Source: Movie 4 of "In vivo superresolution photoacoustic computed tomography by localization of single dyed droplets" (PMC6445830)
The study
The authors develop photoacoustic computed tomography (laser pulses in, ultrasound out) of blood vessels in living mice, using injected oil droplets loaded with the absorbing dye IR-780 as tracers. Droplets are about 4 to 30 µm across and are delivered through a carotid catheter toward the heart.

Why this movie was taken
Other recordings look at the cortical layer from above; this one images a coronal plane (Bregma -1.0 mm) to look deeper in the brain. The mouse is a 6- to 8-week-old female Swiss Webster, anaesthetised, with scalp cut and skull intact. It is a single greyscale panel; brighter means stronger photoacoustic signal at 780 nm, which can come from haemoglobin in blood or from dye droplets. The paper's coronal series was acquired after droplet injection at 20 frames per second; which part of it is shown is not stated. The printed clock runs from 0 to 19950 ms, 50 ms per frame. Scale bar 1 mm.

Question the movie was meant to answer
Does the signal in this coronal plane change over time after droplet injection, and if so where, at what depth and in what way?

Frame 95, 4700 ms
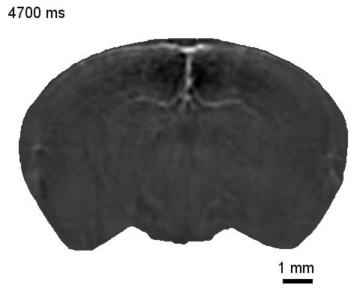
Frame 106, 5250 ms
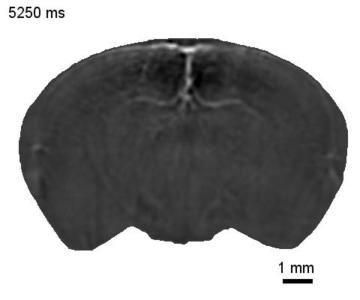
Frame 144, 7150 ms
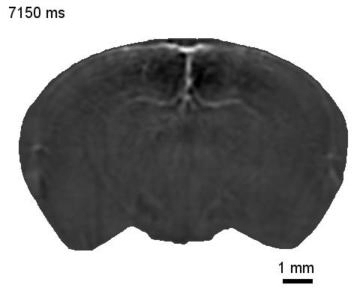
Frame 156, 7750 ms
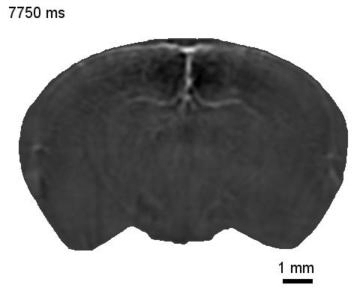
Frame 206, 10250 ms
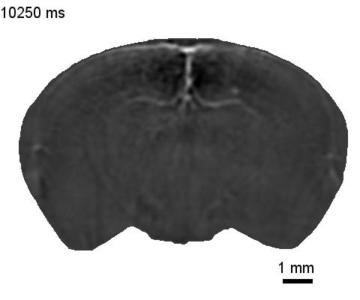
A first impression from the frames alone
An absorber is held at one deep cortical site for over two seconds, then disappears abruptly. Seen: the compact source stays in place from 7550 to 9900 ms with only brief gaps, while the wing and fissure beside it stay steady. It then drops out abruptly. Established: ordinary flow clears a small vessel segment in far less time, and droplets of 4 to 30 µm span the range from capillary-passing to arteriole-blocking. Inference: a droplet lodges temporarily and is freed, so this would be a reversible microvascular plug recorded below upper cortex through intact skull. A train of droplets in one slow channel, or slow exit from the plane, would look similar.

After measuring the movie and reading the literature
Dye spot stays put for two seconds
A dye-bright spot deep in a mouse's cortex stays at one place for about 2.4 seconds and then vanishes, but about 20 other sites in the movie do the same for shorter times, and because the movie appears to switch weak spots off completely, one stuck droplet cannot be told from several slow ones.

The tests that would settle this could not be run: there are no unprocessed data, no uninjected animal and no neighbouring plane. What follows is one event in one animal.

The spot is real in the movie. At a point 1.66 mm from the midline, 1.63 mm below the displayed surface and 0.3 mm above the left wing, a compact bright source is on in 46 of 48 frames from 7550 to 9900 ms. It is 12-24 grey levels above background against a robust SD of 1.6, and its centroid stays within about 10 µm. Image drift, copied blocks and repeated frames do not explain it.

Three facts weaken the story told about it. First, the abrupt end says little. Spots here are clearly on or fully off: at eight other sites 151 of 161 transitions cross in one frame, and amplitudes are bimodal, unlike Movie 2. I infer a gating step in processing or display; the Methods do not say how the movie was rendered. Second, the start is not a clean arrival. The site flashes four times in frames 137-147, and a faint signal sits there from about frame 95, above nearly all same-depth controls; it is weaker in the off frames of 138-151. Third, the level is not steady. It falls to 12, vanishes for one frame and returns at 19, with other spots 0.3 mm above soon after. That could be a replacement droplet. Yet flashes and inner gaps each occur in 17 of 21 holds, so gating may make them and they do not prove a train.

The site is not unique: 18-25 of 97-122 sites hold for 10 frames or more. This is the longest at cuts of 7 to 10 grey, but not at 12, where it breaks up. Movie 2 has a stationary spot of about 1.5 s that fades smoothly.

The best-supported reading is that dye droplets dwell in a small slow vessel, lodged or creeping (about 0.8). That one droplet was lodged throughout and then freed is about 0.35. A train, or slow passage through a plane some 500 µm thick at about 0.2 mm/s, would look the same.

The source paper already states, for its cortical movie, that large droplets were momentarily trapped and quickly cleared. It reports no trapping in the coronal movie, and Fig. 5 shows only moving droplets. Later work counts arrested dye droplets in mouse brain and measures capillary dwell and stall times through the skull with microbubbles. What is left is one timed trace, deeper, of a known behaviour.

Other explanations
1. Train of droplets, or replacement, at one slow site (about 0.3). For: flashes at 137-147, re-brightening at 176, neighbouring spots at 177 and 180. Against: position constant to 10 µm; flashes and gaps are shared by most holds (17 of 21) and so are weak evidence.
2. One droplet moving slowly through the plane along an out-of-plane vessel (about 0.2). The paper's stated resolution volume is 150x150x500 µm, so 0.5 mm in 2.4 s needs only about 0.2 mm/s. For: slow in-plane drift, decline within stretches. Against: no single rise and fall, though gating would hide the edges.
3. Display, codec or reconstruction artefact alone (about 0.15). Gating probably makes the sharp edges. It does not explain why this point brightens and a control patch does not. In a deeper region the same detector finds 3 weak sites (4.6-5.4 grey), all ending by frame 13. A gate set by the frame's brightest spot is not supported (p=0.64). How the movie was rendered is unknown.
4. Bleaching or dissolving of one fixed droplet: the declines within stretches fit, the jump up at 176 does not.

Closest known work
Nearest: PMC6445830 (source, opened): same droplets, momentary trapping and clearing stated for the cortical movie. Left as new: one timed trace, about 1.6 mm deep, in the coronal movie.
PMC10275987 (opened at keyword passages): dye microdroplets in mouse brain; two-photon stacks show arrested droplets under 1% of the total, and the text says larger (~30 µm) droplets and cells used earlier are likely to be arrested in capillaries. Differs: smaller droplets, arrest counted in z-stacks; no timed release in the passages read.
PMC12799139 (opened at keyword passages): transcranial ultrasound tracking of single microbubbles with capillary dwell and stall times across mouse brain, longer mean dwell in deeper cortical layers. Differs: microbubbles, ultrasound, much faster data.
PMC9204343 (opened at keyword passages): microsphere-plugged capillaries recanalize, scored over 12 h, not in real time.
PMC6592909 (commentary on the source; keyword search only): no match for trap, jam, block, deep brain or coronal.

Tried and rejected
Gate set by the brightest spot in each frame: no difference between on and off frames (p=0.64); the weakest shown spot does not follow the frame maximum (rho -0.04, p=0.45).
Frozen frames and image drift: rejected.
Bleaching of a single fixed droplet: disfavoured by the re-brightening at 176.
Uniqueness of the site: rejected.
My first control for the faint early signal used deeper, quieter tissue and made it look stronger than it is; same-depth controls keep frames 95-136 and weaken frames 138-151.
Flashes and gaps as proof of a droplet train: weakened, since 17 of 21 holds show each.
Following the droplet after frame 199: no spot nearby at 200, 201 or 203; at 202 only one about 0.8 mm above, at a site already active earlier.
A search for emboli arrest and release gave nothing relevant in title or opening.

